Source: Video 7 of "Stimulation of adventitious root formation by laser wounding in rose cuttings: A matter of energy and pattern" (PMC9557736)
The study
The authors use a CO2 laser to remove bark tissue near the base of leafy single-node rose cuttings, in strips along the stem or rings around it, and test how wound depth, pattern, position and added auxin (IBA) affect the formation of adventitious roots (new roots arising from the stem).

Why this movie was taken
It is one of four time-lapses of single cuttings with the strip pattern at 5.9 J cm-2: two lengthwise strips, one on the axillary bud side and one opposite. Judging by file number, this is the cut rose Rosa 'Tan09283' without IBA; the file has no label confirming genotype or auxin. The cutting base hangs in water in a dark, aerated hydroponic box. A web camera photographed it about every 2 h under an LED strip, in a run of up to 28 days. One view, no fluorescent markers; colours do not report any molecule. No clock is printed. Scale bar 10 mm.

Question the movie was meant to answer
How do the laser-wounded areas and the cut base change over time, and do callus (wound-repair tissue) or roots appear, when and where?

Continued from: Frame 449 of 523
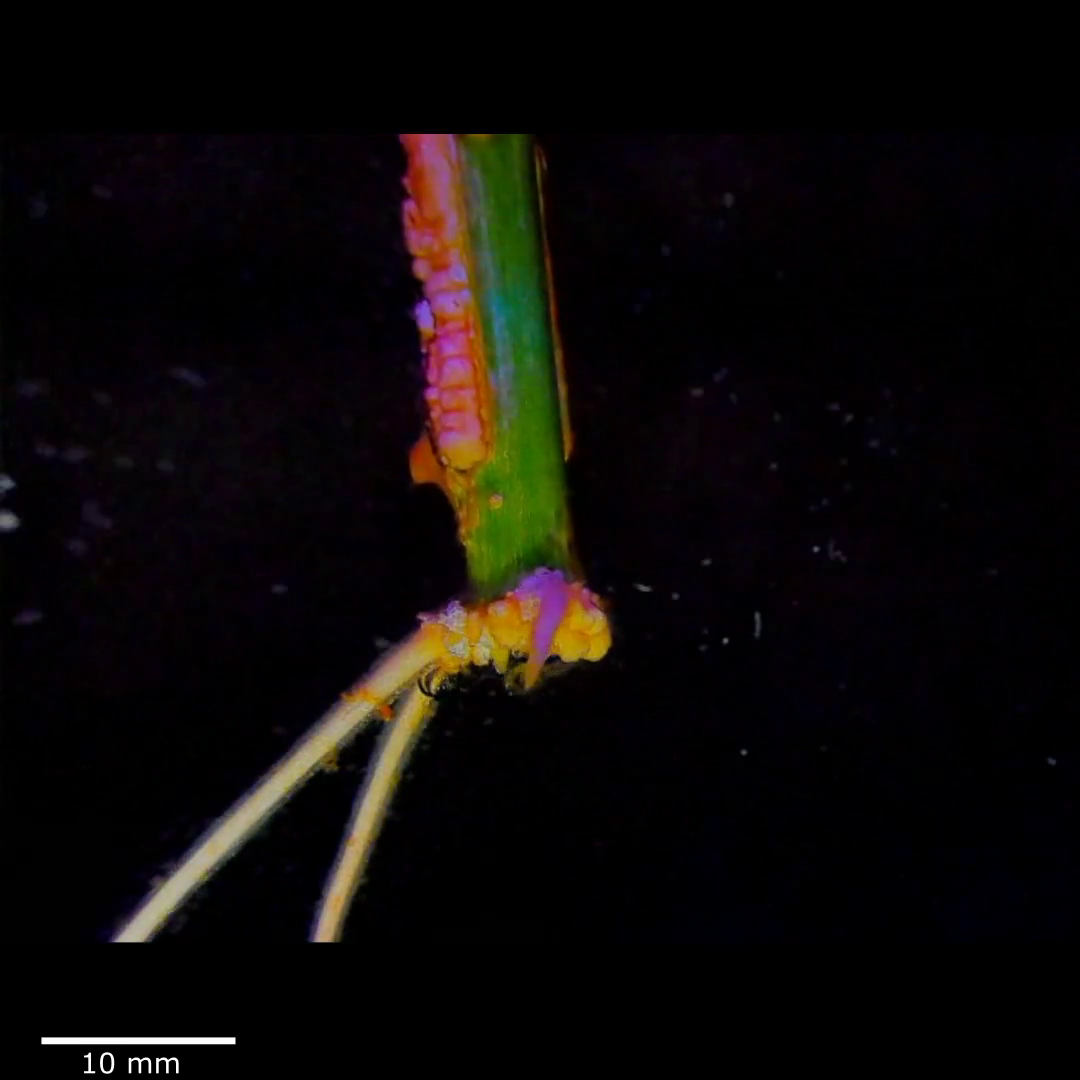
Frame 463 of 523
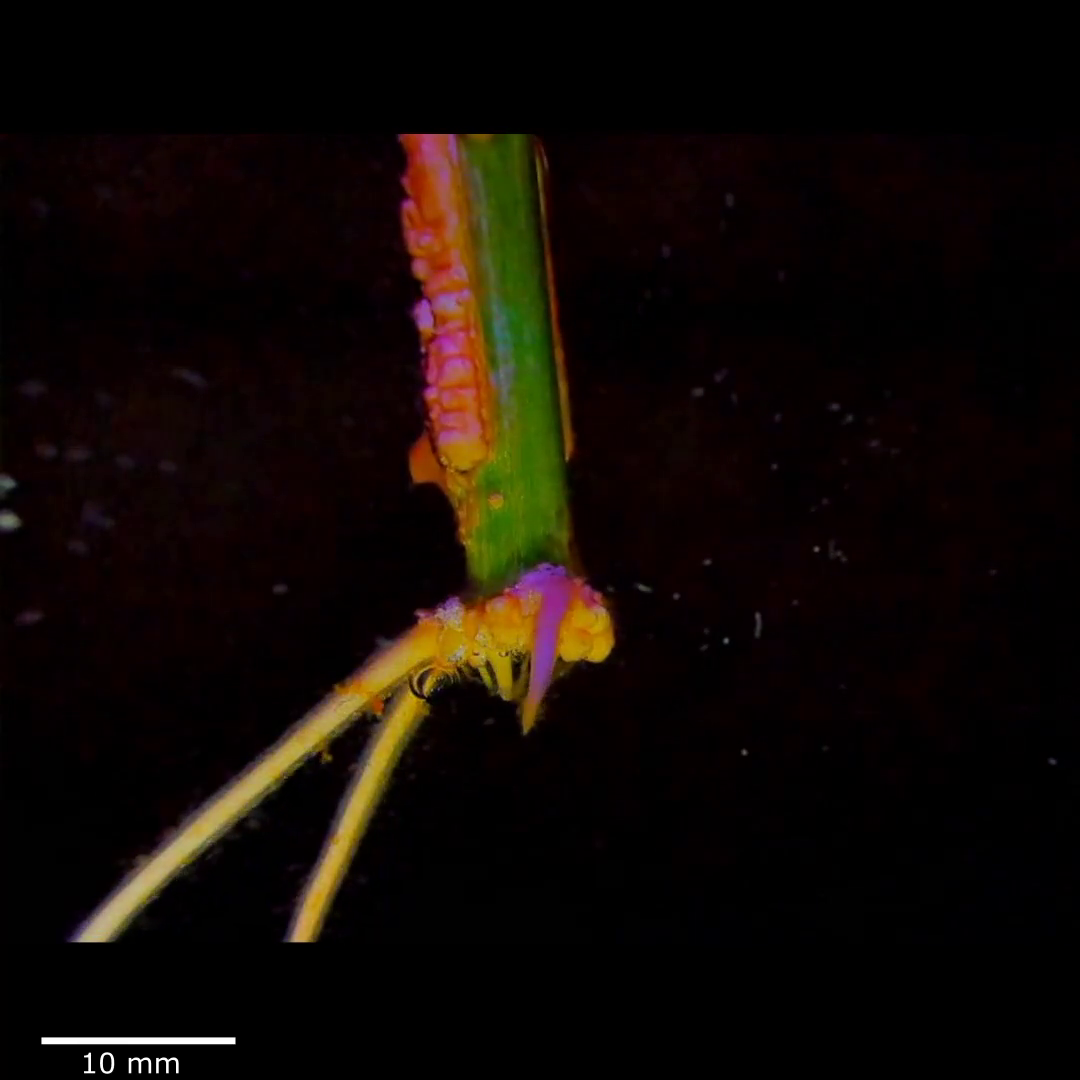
The cutting is now building a wider root system from its base, with the third root extending and a fourth probably emerging. The third root advances steadily by about 2.4 mm over roughly 16 h. At about 3.5 mm a day it is slightly faster than before, but only about half the earlier rate of the thicker root. Its apical meristem is probably becoming better supplied as vascular connections to the stem mature.

Beside it, the small nodule beneath the rim stretches into a narrow, tapering peg, lengthening by about 1.5 mm. This directional growth shows that it is probably a young root rather than callus. A slimmer, shorter peg next to it appears late in the interval and is still ambiguous. Staggered emergence suggests that primordia form or activate at different times around the cut.

The older roots keep tilting outward, the thicker by about another 2°, still without stem movement. Strip callus stays nearly unchanged and rootless, so rooting remains confined to the base.

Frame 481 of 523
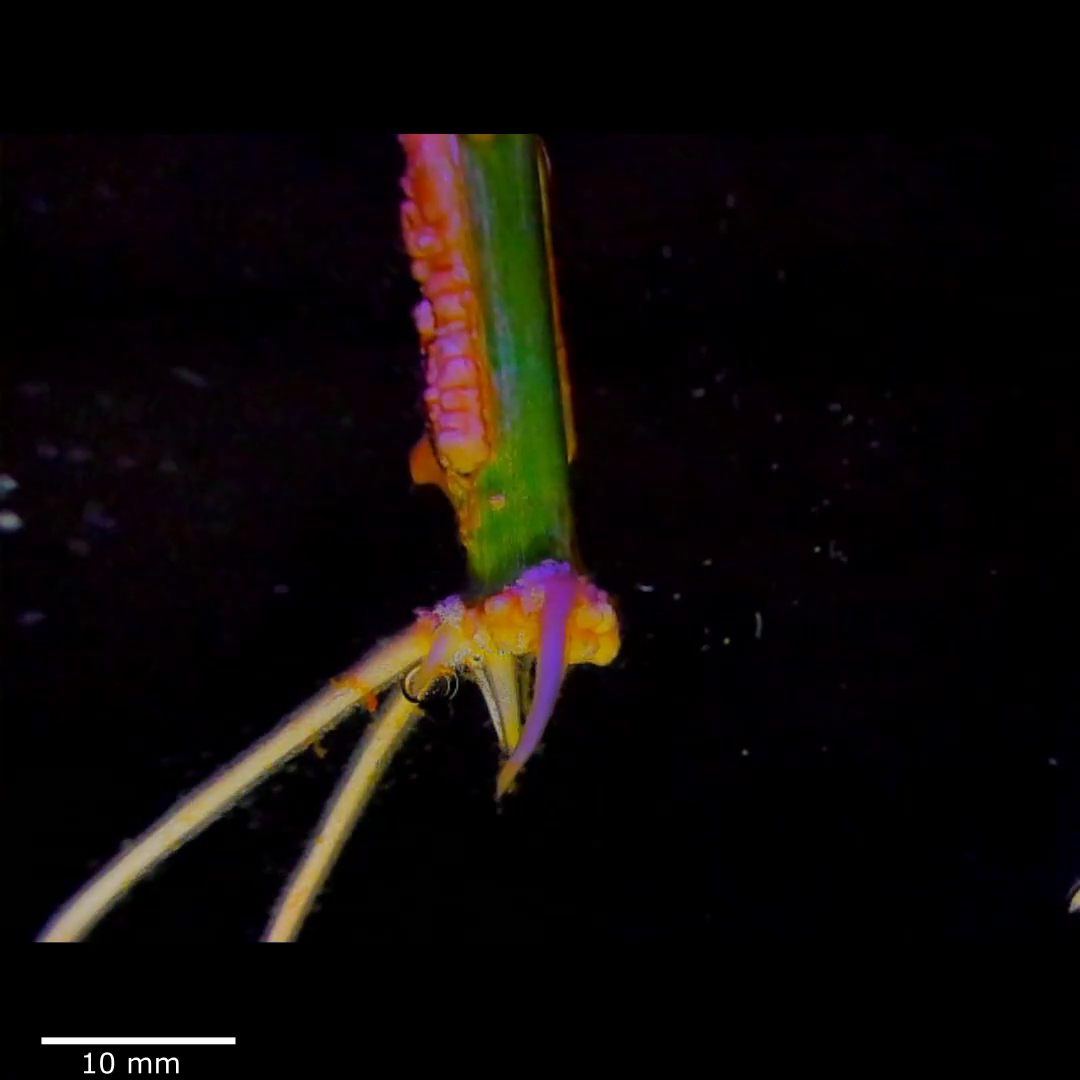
The cutting is still adding roots at the cut: the young ones lengthen and two more emerge. The third root advances by about 3.5 mm in roughly 20 h, about 4 mm a day, so its apical meristem seems well established. The peg beside it extends by about 2.5-3 mm into a tapered axis, strengthening the case for a fourth root. The slimmer peg alongside lengthens at a similar pace into a thin, separate axis about 5 mm long, so it is probably a fifth root rather than clinging film.

In the second half, a new tapered projection grows out over the base of the thicker root. Its gradual, directional extension suggests a sixth root, probably from a primordium hidden in the strip-side callus.

The third root's tip now curves obliquely toward the strip side, which weakens my earlier suggestion of gravity guidance; weak gravity sensing, water movement or uneven growth could contribute. The older roots still tilt outward, the thicker by about 2°, perhaps because new roots and callus crowd their bases. Strip callus stays essentially unchanged and rootless.

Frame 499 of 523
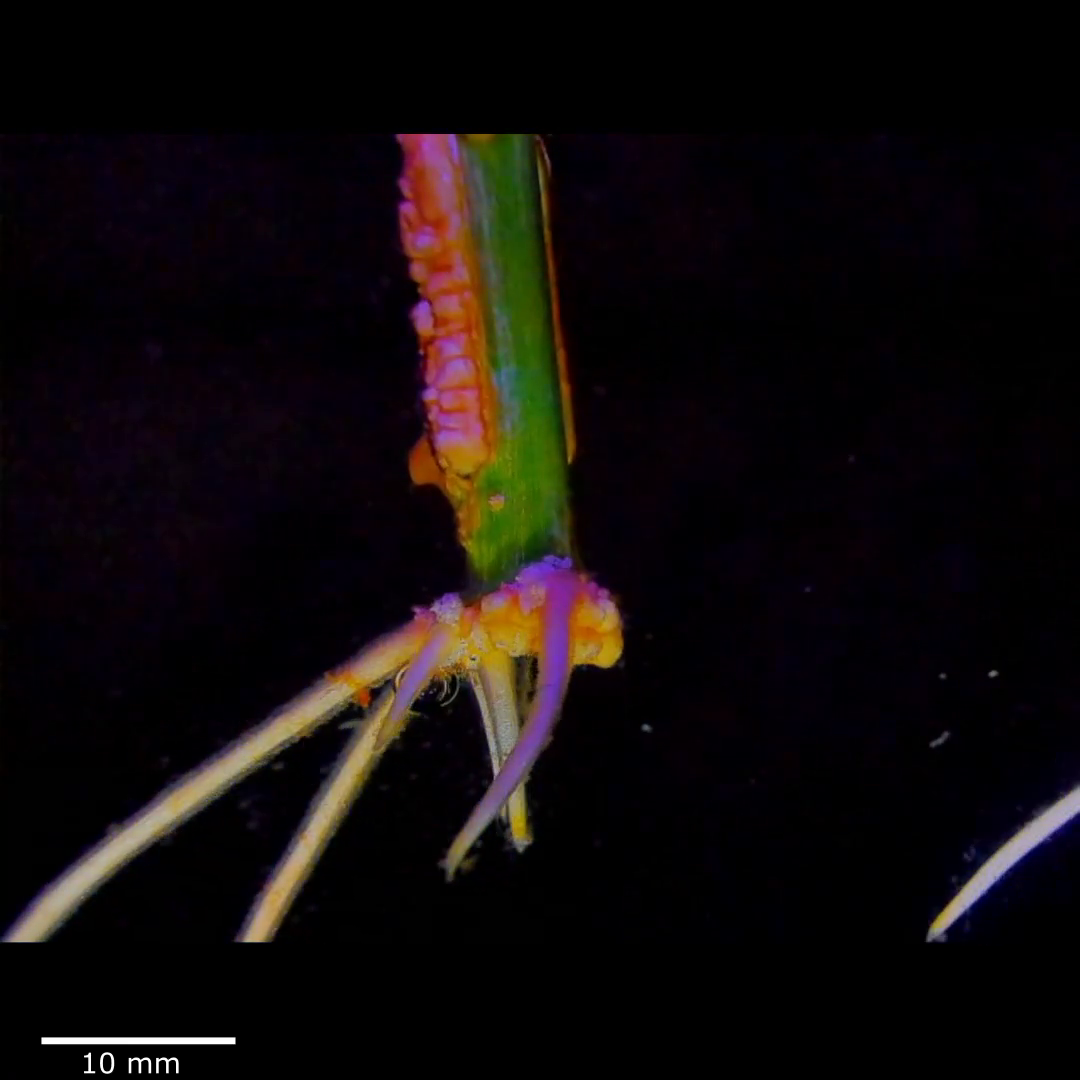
The cutting is now putting its growth into the younger roots. The third root advances by about 5 mm in roughly 20 h, about 6 mm a day and faster than before, probably as its apical meristem enlarges and its vascular link to the stem improves. The fourth emerges clearly beyond the third's shaft and extends by a similar amount, with the slender fifth beside it trailing slightly behind. The projection over the thicker root's base lengthens steadily by about 3.5-4 mm into a tapered axis, confirming a sixth root.

The third root bends farther toward the strip side while the fourth grows almost straight down. These different courses suggest weak or root-specific gravity responses rather than gravity alone.

Late in the interval a pale, curved spur about 1 mm long appears on the older thin root, a short way below its base. It could be the first lateral root or a clinging filament.

The older roots still tilt outward by another 1.5-2 mm at the limit of view, with cause unresolved. Another root enters from the opposite side, well away from this stem, so it probably belongs to a neighbouring cutting.

Base callus barely changes, and the strip callus remains rootless.

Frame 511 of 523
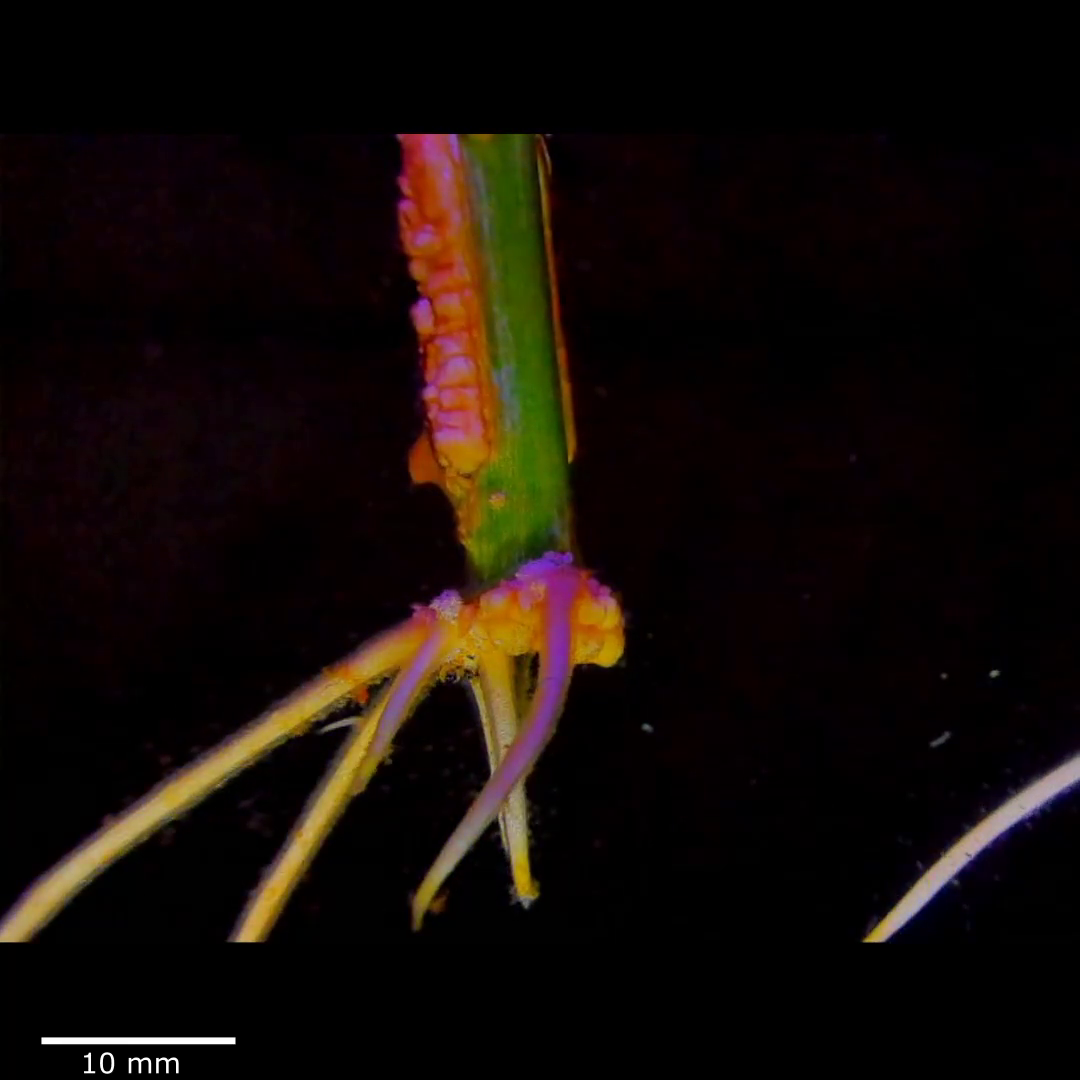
The cutting keeps its young roots growing at a near-steady pace, so the speeding-up I described last has levelled off. Over roughly 12 h the third and fourth roots each advance by about 3 mm, near 6 mm a day, the slender fifth by about 1.5 mm, and the sixth by about 2 mm along the older thin root. Their meristems have probably reached a balance between making new cells and releasing them to elongate. The third root keeps its oblique course and the fourth stays almost vertical, so their growth directions still differ.

The spur on the older thin root lengthens steadily from about 1 to 2.4 mm while staying fixed at its base. It is smooth and tapered, so it is probably a lateral root, formed where the root's inner tissue organised a new meristem.

The older roots tilt outward by only about 0.3-0.5 mm at the limit of view, clearly slower than before. The root probably belonging to a neighbouring cutting extends out of view, and its shaft also shifts by 1-2 mm while nearby specks stay put. Since it does not grow from this callus, crowding at this base cannot explain its shift; hidden tips pushing against an obstacle could move roots of both cuttings, but this is a guess.

Base callus barely changes, and the strip callus remains rootless.

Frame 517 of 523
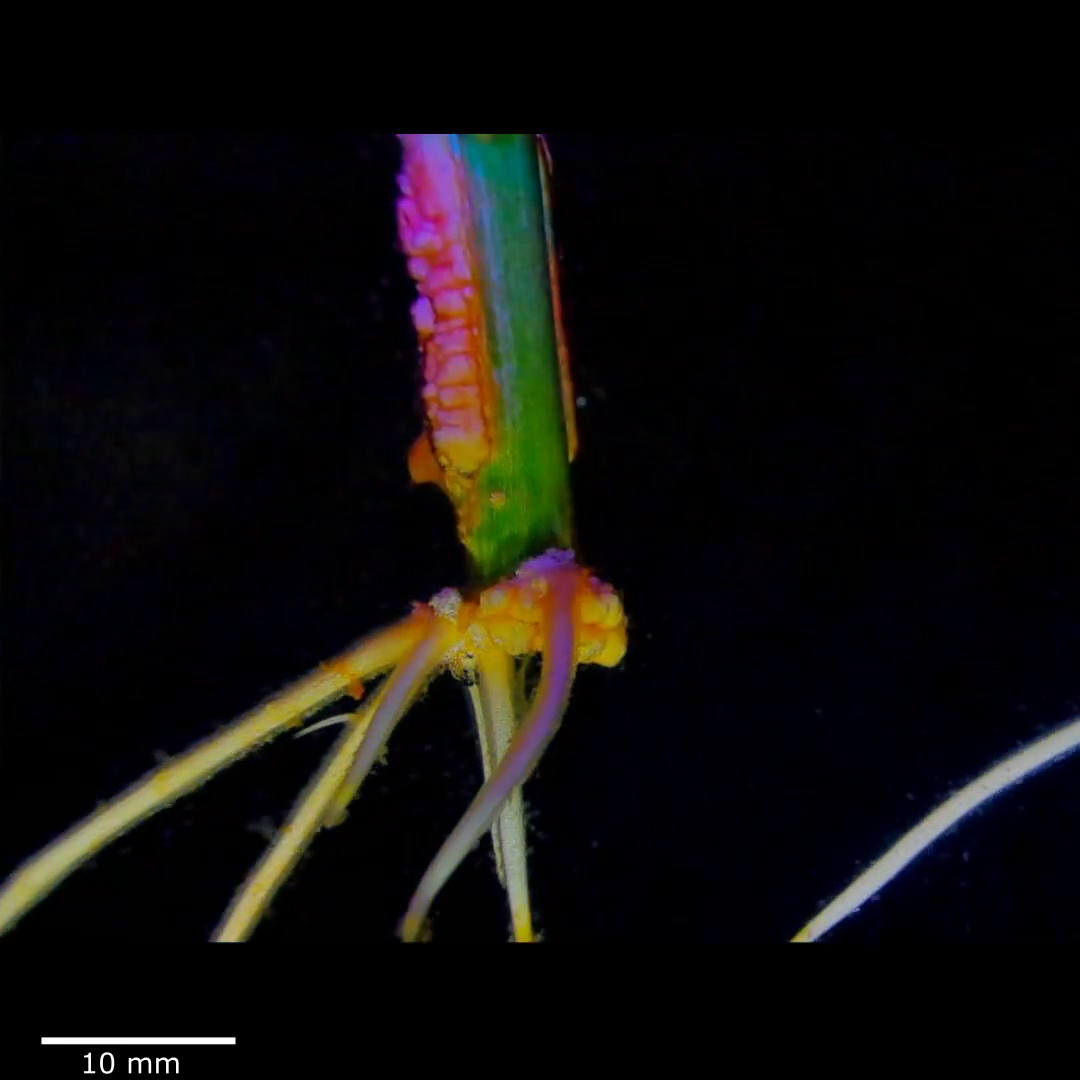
The cutting keeps elongating its young roots and is probably branching. Over roughly 8 h the fourth root advances nearly straight down by about 2 mm, and both it and the third reach the lower limit of view, so their later growth will be hidden. The slender fifth root beside the fourth and the sixth along the older thin root each lengthen by about 2 mm.

The pale, curved spur on that older root extends from about 2.4 to 3.4 mm at the same pace as before, still attached at one point. Continued extension from a fixed base favours a lateral root over a clinging filament.

The older roots and the neighbouring root drift less at first, then swing more strongly in the last step, the neighbour by nearly 2 mm at the limit of view. This synchrony favours a shared mechanical cause, such as moving water or tangled hidden tips, over crowding by callus, for this swing. Base callus hardly changes and strip callus remains rootless.

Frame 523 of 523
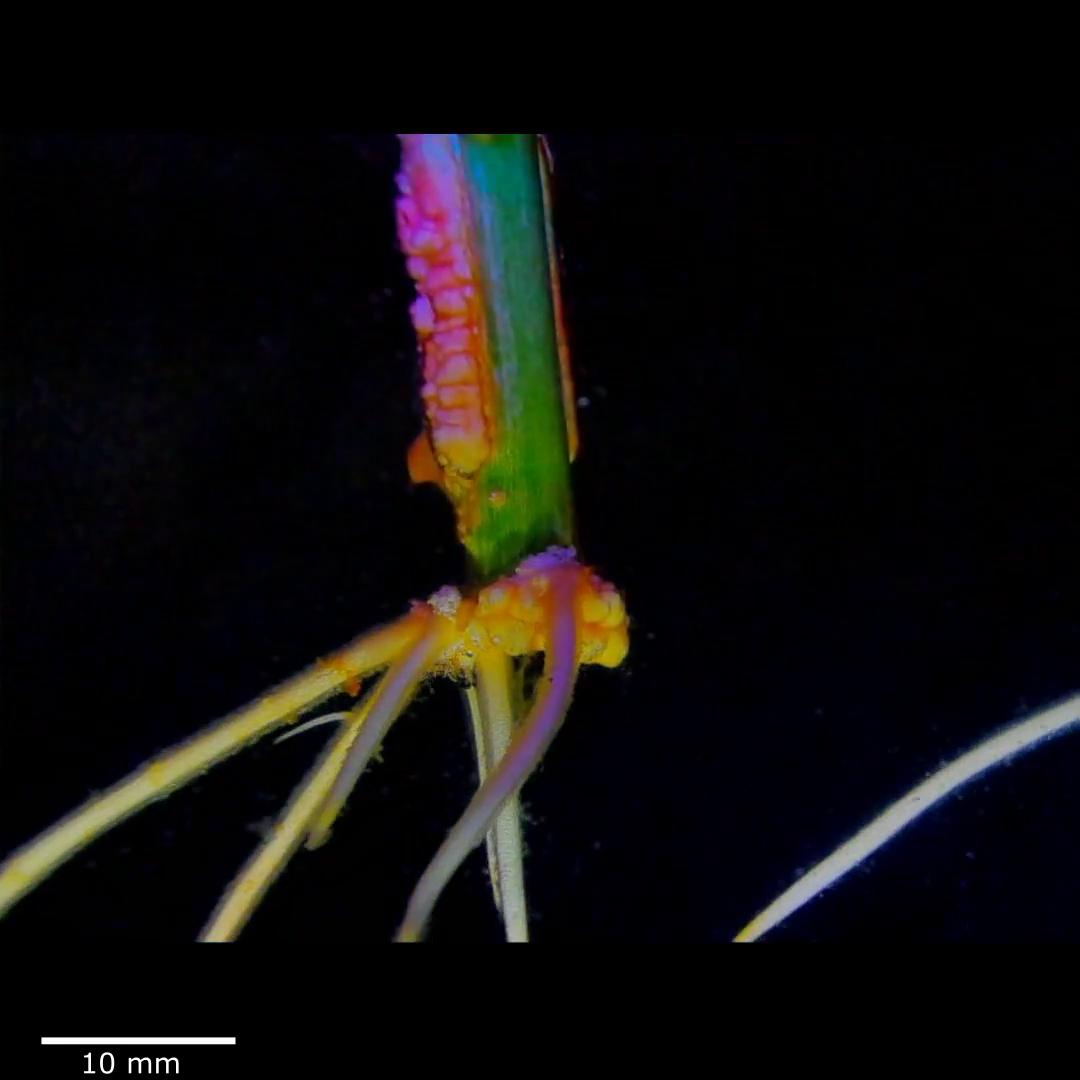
The cutting ends the movie, over roughly the last 6 h, still elongating its young roots and branching. The curved spur on the older thin root lengthens from about 3.4 to 4 mm, strengthening the case for a lateral root. The sixth root and the slender fifth each advance by about 1.5 mm, and the fourth's tip passes out of view.

The older roots of this cutting shift toward the strip side by up to about 0.5-1 mm, and the neighbour by about 3 mm at the limit of view, while the stem stays still. These repeated shifts fit a shared mechanical cause, still unidentified.

Both callus sites remain nearly unchanged. The visible strip made callus but no roots; roots arose only at the cut end, probably where auxin and sugars accumulate, though this view cannot show them or the hidden face.

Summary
The cutting repairs its wounds with callus, then roots from its cut end. Many frames repeat a photograph: the 523 frames hold about 292 distinct ones. At about 2 h each, a frame averages 1.1 h and the movie spans about 24 days.

Callus became recognisable on the visible strip around days 4-6 and as nodules at the cut around days 7.5-10.5. Both probably came from surviving cells near the cambium. The basal callus then outgrew the bark, while strip callus slowed.

Two roots emerged at the strip-side edge of the cut around days 15-16 and lengthened from their tips, reaching about 7-9 mm a day, while attached fragments stayed near the base. A third root became recognisable around day 20, and a fourth, a slender fifth and a sixth between about days 21 and 22. A lateral root probably appeared on one of the first two around day 23.

Auxin and sugars from bud and leaf probably collected at the cut and supported rooting, but the movie cannot show this. In Rosa canina with similar strips, auxin at the base was highest at severance and fell within a day (PMC11682910), so its decisive action may be early and invisible here.

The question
The movie answers this partly. It clearly shows visible-strip callus (frames 67-133, continuing to 317) before distinct basal nodules (161-227), and roots only later (319-383). Six roots probably arose at or just above the cut (319-383, 409-499), and none from the visible strip by frame 523. So this wound made callus without visible rooting. Roots at the base but not in the strips were also reported for laser-wounded Rosa canina, where the wounds still raised rooting (PMC11682910).

The opposite flank is less certain: a thin ridge there after the stem turned (frames 358-523) is probably the second strip seen edge-on. Hidden faces, internal primordia and exact origins remain unknown. One cutting, with genotype and auxin unconfirmed and no unwounded control, cannot show whether wounding changed rooting.

Strip callus is not always rootless. In the study's next movie (Video 8, perhaps the same rose with IBA), many roots burst from both strips from about day 20, while its cut end made almost none. In Video 6, as here, strip callus stayed rootless along most of its length and roots came from near the base.

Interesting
1. Strip callus forms fairly regular blocks about 1 mm tall, separated by grooves (frames 317-523). Surviving cambial or ray cells, or the laser's scan pattern, may set this spacing. The pattern is clear, its cause uncertain. Vary scan spacing and section early wounds.

2. The first two roots came from the cut sector beneath the strip, and most others followed days later elsewhere around the cut. The strip may redirect auxin or sugars, or that sector may simply hold more competent cells. Confidence is low with one cutting. Map root positions in many cuttings with rotated or absent strips, and measure auxin by sector.

3. The thicker root tilted outward by roughly 20° between frames 407 and 523, while younger roots took different courses. Tip contact, water movement or crowding could tilt it, and weak gravity sensing could explain varied courses. A neighbouring root swung in the same late steps, which favours a mechanical cause. The movement is certain, the mechanism is not. Film whole roots in still, deeper water, then rotate the cuttings.

